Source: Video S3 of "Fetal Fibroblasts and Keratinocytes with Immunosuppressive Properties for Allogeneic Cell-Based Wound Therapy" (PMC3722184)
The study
The authors grow and bank fibroblasts and keratinocytes from a single skin sample of a 19-week human fetus, characterise them, and test in culture whether they could be used, alone or together, in an allogeneic skin substitute for wounds.

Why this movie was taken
It is one of three scratch-assay movies (keratinocytes alone, fibroblasts alone, both together); this one is the co-culture. Fetal fibroblasts and keratinocytes were seeded 1:1 (100,000 cells per well, 12-well plate) and left overnight to form a confluent monolayer. The layer was scratched with a pipette tip and the medium replaced by fresh non-supplemented medium. Single greyscale transmitted-light view with no fluorescent marker, so the two cell types are not colour-coded. At the start the cell-free scratch runs vertically between two cell sheets. One image every 10 min; the printed clock (h:min) runs from 00:00 to 22:10. No scale bar.

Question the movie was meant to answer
What do the cells at and behind the scratch edges do over time, and how does the cell-free area change, when both cell types are cultured together?

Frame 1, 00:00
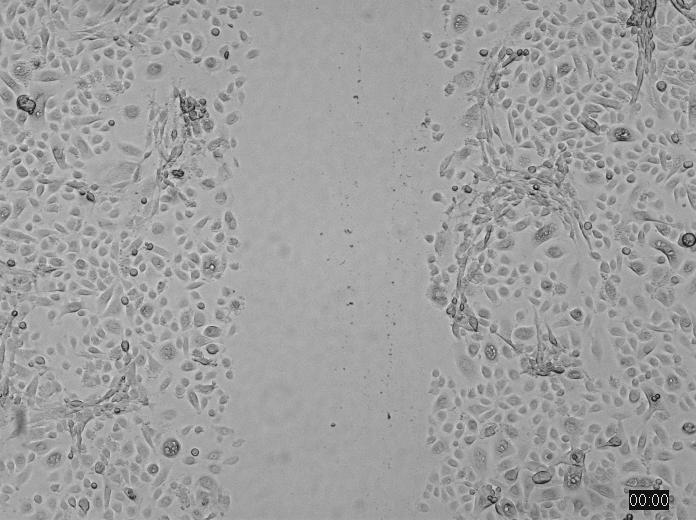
The system is a mixed layer of human fetal skin cells whose two partners normally divide the work of repair. In skin wounds, keratinocytes crawl as a cohesive epithelial sheet to restore the cover, while fibroblasts move more individually, remodel matrix and release factors such as KGF that stimulate keratinocytes. Scratching removes neighbours and contact constraint, so cells at the border can polarise, extend Rac- and actin-driven lamellipodia and crawl into the space, with followers pulled or released behind them. The fresh, non-supplemented medium limits added growth stimuli, so the test is how far the cells advance with mostly their own signals, though division could still contribute.

At 00:00 the layer has just been injured and has not visibly responded. Small, compact, rounded-to-polygonal cells, probably keratinocytes, dominate both sides; spindle-shaped cells aligned in strands, probably fibroblasts, run among them, so the two types seem partly sorted rather than evenly mixed. Shape alone cannot prove identity. A few large, spread cells may be differentiating keratinocytes, and the dark round ones may be dividing, dying or loosely attached. Border cells remain compact, without obvious broad lamellipodia facing the gap, which holds only scattered remnants, so any cells entering it later must come from the two margins.

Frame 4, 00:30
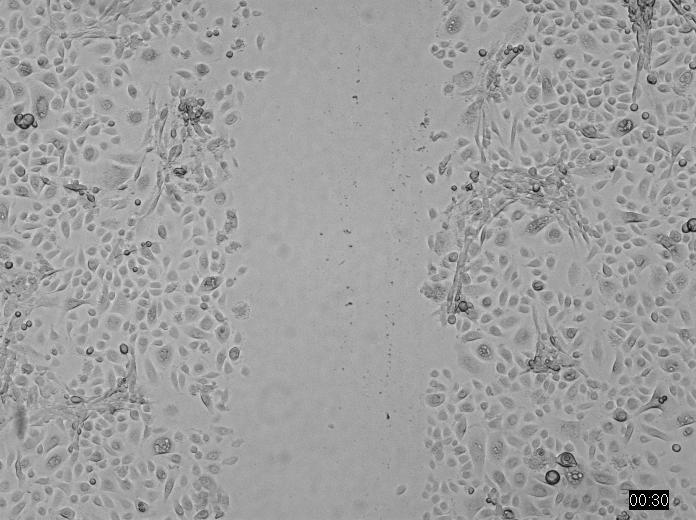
The mixed layer is already motile, but the movement is not yet organised toward the wound. Within 30 minutes the small, probable keratinocytes change shape and shuffle past one another well behind both borders, so their adhesions seem loose enough for neighbours to exchange places. At the margins there are only small, uneven gains, clearest where a few cells in the upper part of the left border lean outward. The gap stays essentially as wide as before, probably because edge cells need time to polarise and build stable lamellipodia and new adhesions.

The probable fibroblast strand along the right border is under tension: its lower end loses a thin process that reached toward the neighbouring cluster, and the cell there shortens and rounds as the strand straightens, which fits actomyosin contraction.

Cells are also dividing. Just behind the upper left border, a cell that was already round at 00:00 lengthens by 00:20 and is two small cells at 00:30, as expected for cytokinesis; it must have entered mitosis before or at scratching, so this is not a wound response. Deeper in the right sheet, two spread cells round up by 00:20, through mitotic entry or detachment, without daughters so far.

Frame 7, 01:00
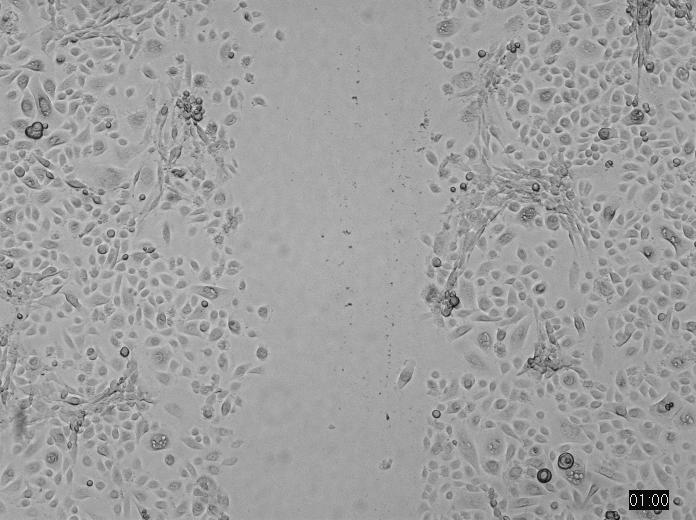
The wound response is now directional at a few points, carried by individual cells rather than by a joined sheet. Several small, probable keratinocytes move ahead of the left border, including one in its lower half that was at the edge at 00:30. From the right, one cell detaches from its neighbours by 00:50 and crawls into the gap, elongating as it goes, while another already in the gap nearby moves further inward. Most of both margins barely advance. Such breakaways suggest that traction at the front exceeds weak cell-cell adhesion; low calcium in the medium would do this to keratinocytes, but that is a guess.

The probable fibroblast strand at the right border keeps contracting, and its lower end gathers into a clump of rounded cells; the cluster near the left border also becomes rounder, fitting lost attachment under tension.

Background division continues far behind the front: a small cell deep in the right sheet, round for half an hour, is a pair at 00:40 and has flattened by 00:50. In the upper right sheet a spindle-shaped cell rounds up between 00:50 and 01:00 without daughters, so mitotic entry and detachment both remain possible there.

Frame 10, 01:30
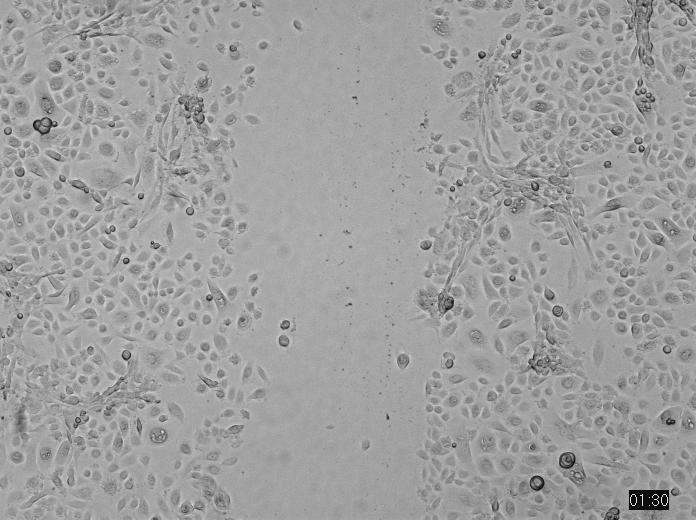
Wound entry is still led by single cells, and the two margins behave differently. On the left, small probable keratinocytes move ahead of the sheet, and the lower part of that border also gains some ground. The right margin as a whole barely moves, although one loose cell nearby keeps crawling steadily inward. The other breakaway from the right shortens and rounds and makes little inward progress, so protrusion alone does not ensure sustained migration.

The two rounded neighbours now in front of the left border are not daughters. They were separate cells at 01:00 that moved out, elongated, converged and rounded between 01:20 and 01:30. Contact-induced retraction or weak adhesion could explain this.

True division looks different, and it also occurs at the wound edge: a cell at the lower right border is a clean sphere from 00:50, splits into two at 01:20 and has two flat daughters by 01:30. By contrast the rounded cell in the upper right sheet, probably the one noted at 01:00, spreads again without dividing, so reversible contraction now looks likelier than mitosis there. The fibroblast-like strand at the right border stays taut, ending in its compact clump, consistent with sustained contractile tension.

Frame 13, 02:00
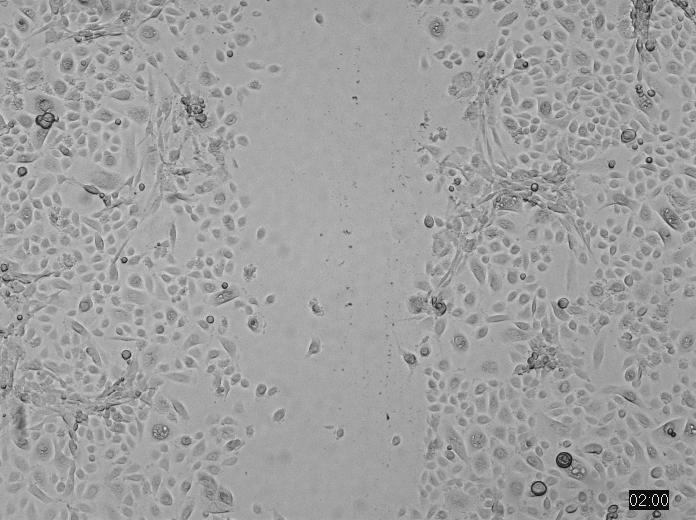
The pair in front of the left border now strengthens the case for brief contact inhibition of locomotion. Both rounded cells respread within about 10 minutes, separate and crawl deeper into the gap. A local, reversible loss of adhesion followed by repolarisation away from each other would explain this; it argues against death or permanent detachment.

More single cells also leave both margins. On the left, small probable keratinocytes advance at several heights, including a polarised cell that pulls steadily away from the lower border. On the right, another cell leaves the lower border and follows the loose cell already crossing the gap. The stalled right breakaway instead extends a long, thin process and drifts slightly back toward its margin, so open space alone does not set direction.

The main right border still barely advances. The fibroblast-like strand keeps its terminal clump, but its body is thinner and less distinct, perhaps as it continues to contract or rearrange.

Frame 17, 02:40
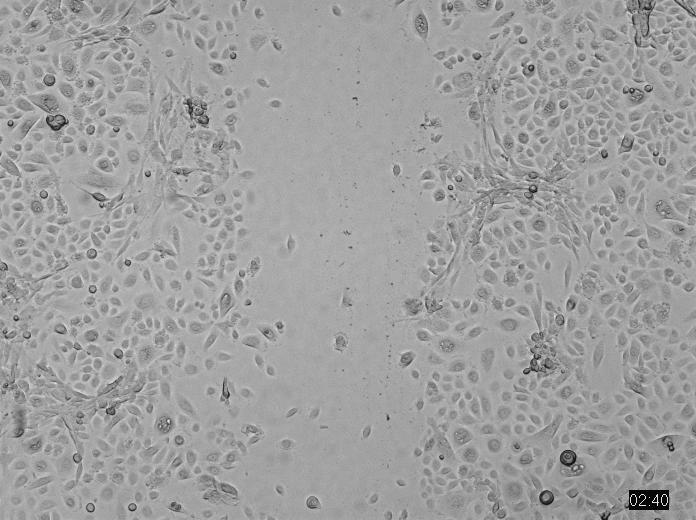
The first breakaways are now real explorers of the wound, from both sides. The two left-derived cells that separated after meeting each advance about two small-cell lengths, bringing them near the middle of the gap. Their persistence after parting fits a front-rear polarity that held, with Rac-driven protrusion at the front and rear release. The lower one still rounds briefly, so its adhesion probably continues to fluctuate. The loose lower cell from the right is ahead of them: it passes the midline at about 02:10 and keeps going toward cells leaving the left border, with a second right-derived cell following steadily behind.

Recruitment broadens on both sides. More left-border cells follow, and at the right a small cell leaves the upper border. A large cell at the top of that border elongates and shifts into the space, so entry is not limited to the small, probable keratinocytes. The stalled right breakaway loses its long process and rounds without net progress; its protrusion probably never gained lasting traction.

Deep in the right sheet, a cell clump tightens while a spindle-shaped, probable fibroblast extends above it, consistent with local contraction. Closure remains piecemeal, without a joined advancing sheet.

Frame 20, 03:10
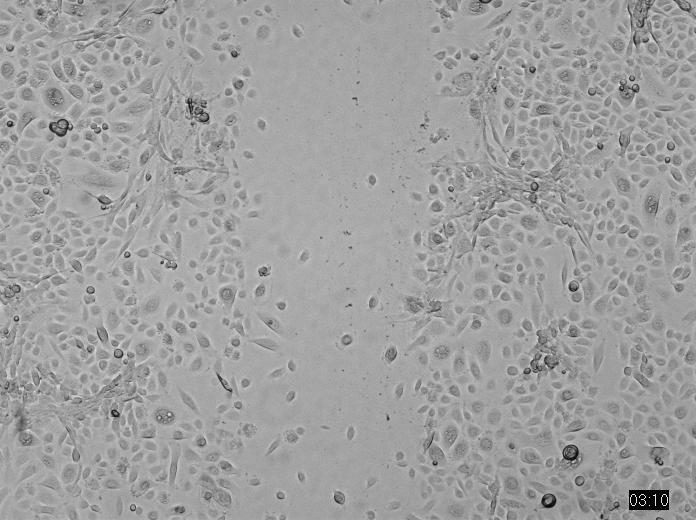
The wound is still being colonised by single cells, but they now differ clearly in persistence. The upper of the two left-derived explorers broadens and elongates, then passes the middle of the gap and nears the right border, as expected if one stable lamellipodium keeps driving it. Its former partner, at the same height a little below, rounds and hardly advances, so losing contact was not enough to sustain its polarity; its adhesion is probably weak. From the right, the small upper cell crawls steadily inward, as does a cell off the lower border, probably the breakaway I called stalled, so its arrest looks temporary. The large cell at the top moves away up the gap and leaves view.

Left-border followers elongate toward the space, yet both main borders gain little. The fibroblast-like strand at the right border shortens and loses much of its link to its terminal clump, suggesting contraction overcame attachment. In the right sheet one cell rounds fully; mitotic entry is possible, but I see no clear daughters.

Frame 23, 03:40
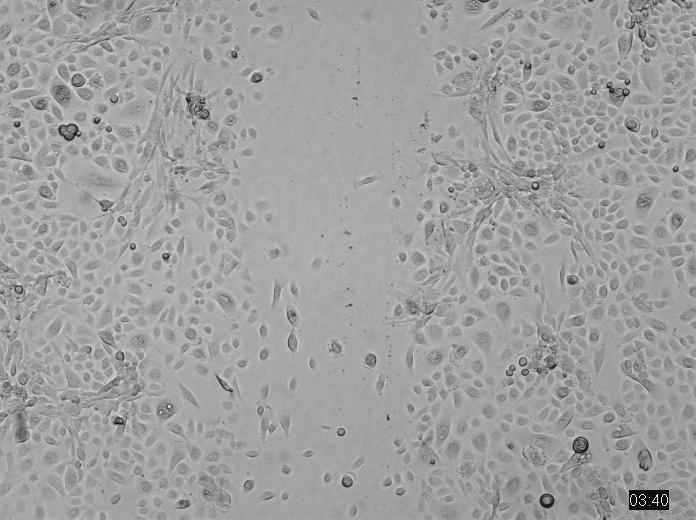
The gap is still filling from scattered cells, but the lower left border now sends a more coordinated group. Several small, probable keratinocytes advance together and elongate along the gap, two nearly end to end. They travel inward across their long axis, which could mean broad side-facing lamellipodia, as in other crawling keratinocytes.

The leading explorer appears to reach the clump at the right border, so a left-derived cell has crossed the whole space. Its former partner ruffles, rounds by 03:30 and partly respreads without inward gain, supporting fluctuating adhesion. The once-stalled right breakaway, though compact, keeps moving toward it, so broad spreading is not needed for displacement. Lower in the mid-gap, the second right-derived crawler stops and becomes a clean sphere from 03:20, which could be mitotic entry. The small upper right-derived cell stalls while changing shape.

In the right sheet, rounded cells separate from the contracted clump. One rounds by 03:20 and becomes two smaller adjacent bodies at 03:40: possible cytokinesis, though fragmentation would look similar. The fibroblast-like strands remain drawn toward a common hub, consistent with shared tension, while the upper gap stays nearly bare.

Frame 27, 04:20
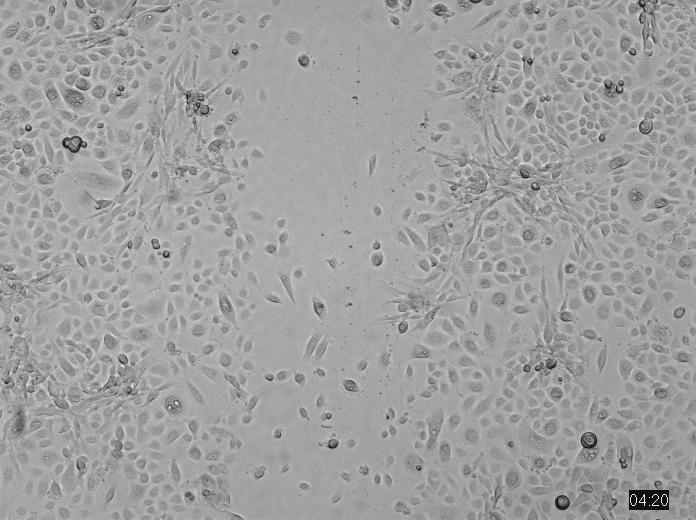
The wound is now being colonised from both sides, still as loosely linked cells, and it has had its first clear division in open space. The right-derived crawler that became a sphere in mid-gap splits into two small cells at 03:50, so a cell that has left the sheet can complete mitosis and add cover where it stands. In the right sheet, the round cell that became two bodies by 03:40 is likewise a pair of pale, flattening neighbours by 03:50, as expected for cytokinesis, whereas another round cell beside it merges back into the contracted clump.

The group from the lower left border keeps advancing inward together. Its two nearly end-to-end cells move on, and two slender cells now lie in parallel just below the leader. One is the explorer's former partner, which drifted back and met the group around 04:00; no rounding preceded this, so they are neighbours rather than daughters. Small cells also leave the right border at mid-height.

The upper gap gains its clearest recruit from the left: a compact, rounded cell that glides steadily inward, again without broad spreading. The stalled small cell near the middle swings its long axis by about a right angle with little inward gain, as if its front is being repositioned without lasting polarity. Fibroblast-like strands look more star-shaped around their hubs, fitting continued contraction.

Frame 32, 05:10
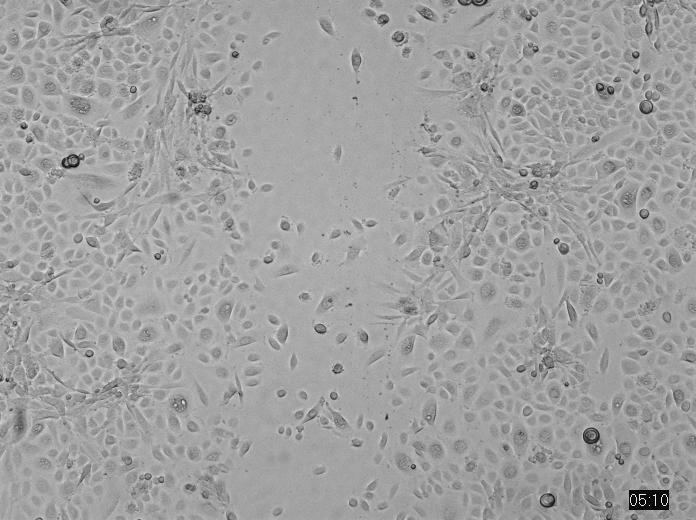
The co-culture is still filling the wound through independent crawlers, and the upper gap is now being entered more actively. The compact left-derived glider keeps a nearly even pace toward mid-gap but elongates along the gap as it travels, while a second cell follows above it. More cells also appear near the upper right border. The small right-derived cell resumes a slow inward crawl, so the polarity loss I suggested was temporary; it travels roughly across its long axis, again fitting a broad side-facing lamellipodium.

Crowding does not produce a joined sheet lower down. The dark cell leading the left-derived group broadens near mid-gap but hardly advances. Just below, several cells gather by 04:40, then two stretch into a V by 05:10. Brief contacts followed by respreading fit weak adhesion and repolarisation, with no clear division.

The main borders gain little. Fibroblast-like strands remain drawn toward their hubs, suggesting sustained tension rather than organised migration into the wound.

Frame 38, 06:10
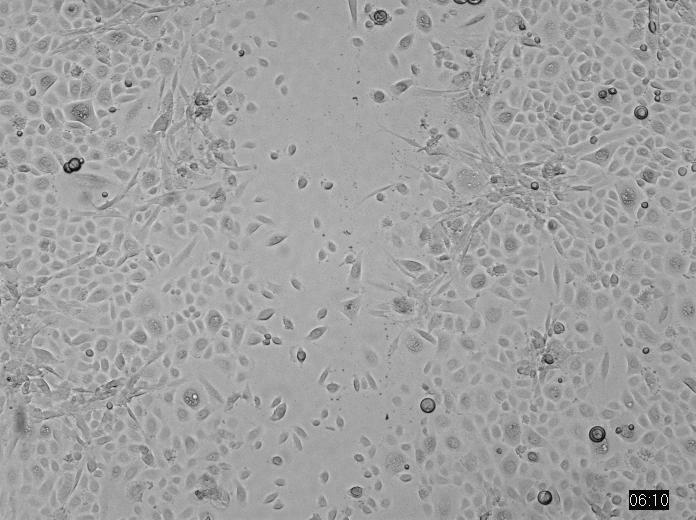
The wound is now crossed in both directions by single crawlers, so open space alone does not set their course. In the upper gap the small right-derived cell, after its pauses, travels well past the midline toward the left border, while cells from both margins approach each other below it. The compact left-derived glider reaches cells off the right border and slows. Lower down, a compact dark cell runs steadily leftward, suggesting stable polarity without broad spreading, while the left-derived leader advances, then flattens near the right-hand spiky clump. The V-shaped cells disperse within 20 minutes, again fitting brief contacts. Cells now cover roughly two fifths of the original space.

Division keeps contributing at a low level. A cell off the lower left border is a sphere from 05:40 and a pair at 06:10, the order expected for mitotic rounding and cytokinesis, and single cells deep in the left and right sheets become pairs at 05:40 and 05:50. A large cell at the lower right border also rounds by 05:40 and stays rounded, compatible with mitosis or detachment.

A thin process from the right fibroblast-like hub extends into the gap, so its tension does not preclude outward protrusion.

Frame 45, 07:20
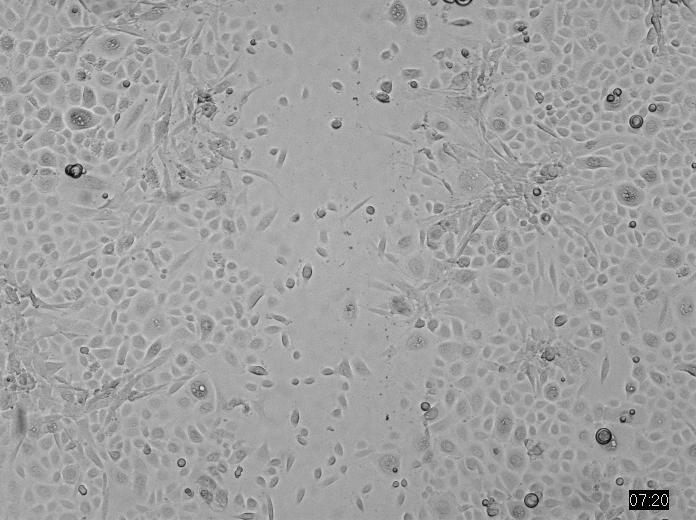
Cell division is adding to both borders, although migration still supplies nearly all the cells in the gap. The large rounded cell at the lower right border elongates by 06:30, is two-lobed at 06:40 and is two separate round cells by 07:00. This order fits anaphase elongation and cytokinesis, and settles my earlier choice between mitosis and detachment for this cell. By 07:20 the lower daughter seems to be spreading again. A small cell further down the same border, round from 06:30, is a pair at 07:10, and another at the lower left border becomes one at 07:20. The much longer rounding of the large cell, nearly an hour against about half an hour, suggests that cell size or type affects mitosis.

Crawlers still choose varied courses. One compact cell near mid-gap turns and travels along the wound into the bare upper part, while another leaves the right border inward. Of two cells off the upper right border, one moves away, then doubles back to sit against the other, so this pair is not daughters.

The lower leg of the right fibroblast-like hub gathers into a thicker, straighter cable ending in compact cells, probably through sustained actomyosin contraction. Neither main margin advances as a sheet.

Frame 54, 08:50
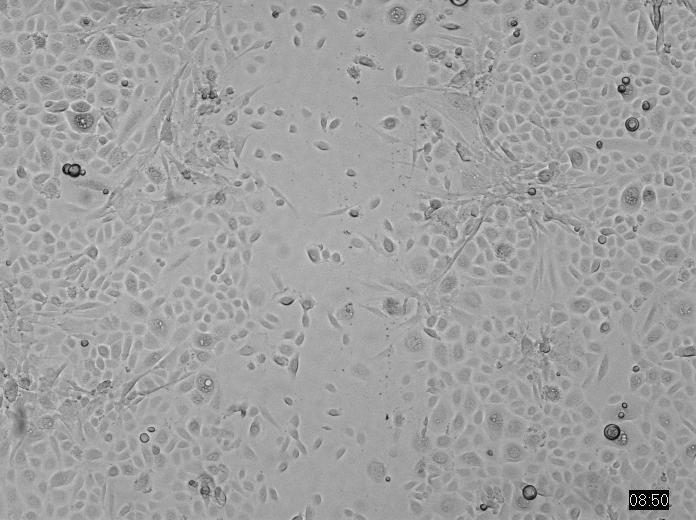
The wound is becoming more evenly populated, still by separate crawlers and now also by division along the left border. The formerly bare upper gap gains several small, probable keratinocytes, while more left-derived cells scatter toward mid-gap at middle height; the lower centre meanwhile loses cover, from about two fifths at 06:10 to a quarter, so crawlers redistribute as well as arrive. Encounters remain brief: two cells ahead of the left border are compact and rounded at 08:40, then respread with pointed processes by 08:50, again fitting transient retraction and renewed adhesion.

Real mitoses differ, with a clean sphere for about half an hour and then a pair. Along the left border such pairs form at 08:00, 08:20 and 08:30 at different heights, the 08:20 one just inside the gap, and their daughters move apart. The daughters at the lower right border have probably flattened.

The right fibroblast-like network is reshaping in two ways. At its upper edge, a broad cell slowly lengthens the tapered process it already held into the gap, while the lower cable lengthens, thins and straightens toward the margin. Sustained protrusion and adhesion under tension would explain both. Beside it, a flat cell folds into a dark, compact body by 08:40, probably through local contraction or loss of attachment.

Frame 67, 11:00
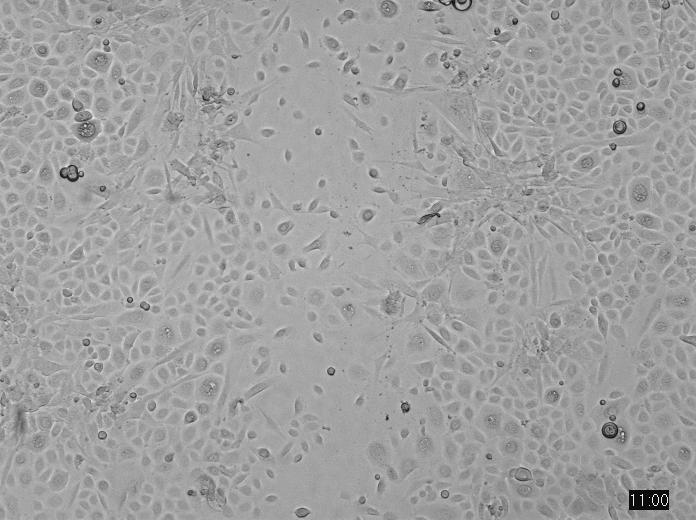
The wound is still being filled by wandering single cells, and occupancy is not rising evenly. More small, probable keratinocytes spread into the gap at middle height, which gains most, and some into the upper part. The lower centre stays sparse, with about a quarter of it covered throughout, so new arrivals there are no more than balanced by departures. Several cells line up side by side near mid-gap around 09:30, then disperse, again without forming lasting junctions. Division adds a few more, behind the left border at about 09:10 and 10:00; a lone cell in the lower gap becomes a clean sphere by 10:50, which may be mitotic entry.

The right fibroblast-like network both holds and releases tension. Its broad upper cell keeps the long process reaching into the gap, so that attachment is stable, while the lower cable stays taut to about 10:20 and is no longer visible as a continuous line by 11:00, probably because an end detached or its cells rearranged.

The compact body beside this hub respreads into a broad, ruffled cell by 09:30–10:00, then folds up again, darkest at 11:00. Such cycling suggests alternating adhesion and actomyosin contraction, though death could still follow.

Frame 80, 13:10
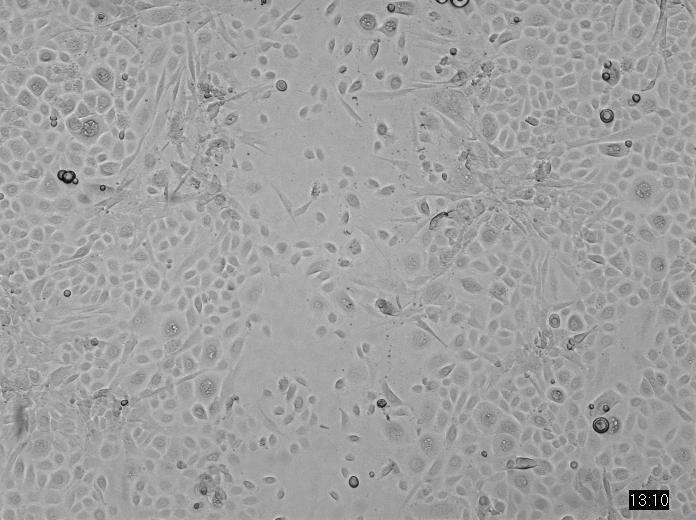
The folding cell beside the right fibroblast-like hub appears to be cycling rather than dying: it respreads within about 40 minutes, stays broad through 12:30, then folds dark again by 13:10. With the earlier fold at 08:40, that makes collapses a little over two hours apart. This weakens the death reading and fits alternating adhesion, ruffling and actomyosin contraction. A second, separate ruffled cell further down that border also folds into a compact, tailed body from 12:30.

The hub's lower cable was not permanently lost: a diagonal strand runs toward the margin again from about 12:00, so its cells probably reattached or realigned. The upper cell's long process still holds and lengthens.

The lone sphere in the lower gap splits at 11:20, and its daughters flatten and walk apart by 11:50, so division again adds cells inside the wound itself. Small, probable keratinocytes now nearly span the gap at middle height and gather off the lower left border, but remain separate, with open space between these groups. They pass a slender, probable fibroblast in the upper gap that hardly moves, so fill still depends mainly on the crawlers. One upper crawler travels leftward, then rounds by 13:10, through retraction or mitotic entry.

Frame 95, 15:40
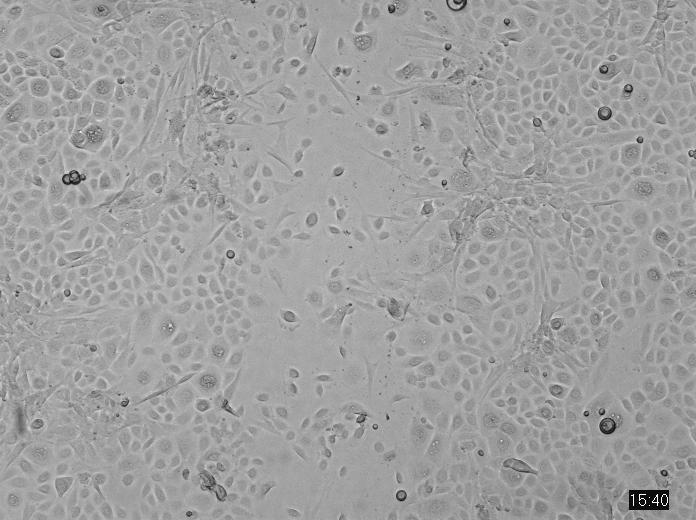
The gap is still being reshuffled rather than sealed. The small, probable keratinocytes that nearly spanned middle height thin out there, from about half covered to two fifths in its centre, while cells gather a little more densely along the left border, so some crawlers probably return to the sheet. One travels down the wound, rounds visibly by 15:20 and is oval again by 15:40, again fitting fluctuating adhesion.

The upper crawler that rounded at 13:10 is elongated against the left border's process by 13:40, without visible daughters, so retraction now looks likelier than mitosis. Another cell in the upper gap does divide: round from 13:40, it is a pair at 14:20, although its daughters stay small and rounded for about an hour. In mid-gap, a compact cell opens into a broad fan by 15:20, probably as a lamellipodium gains traction.

Probable fibroblasts contribute more now: flat, branched cells reach in from the upper left, and the slender cell I called nearly still lengthens and shifts. The right hub's diagonal strand fades, while another deeper in the sheet becomes distinct toward a lower clump, suggesting tension is rerouted. The hub's folding cell stays partly ruffled without a clear new collapse, so its two-hour rhythm is unconfirmed; the tailed cell below it darkens about 14:10 and partly reopens by 14:50.

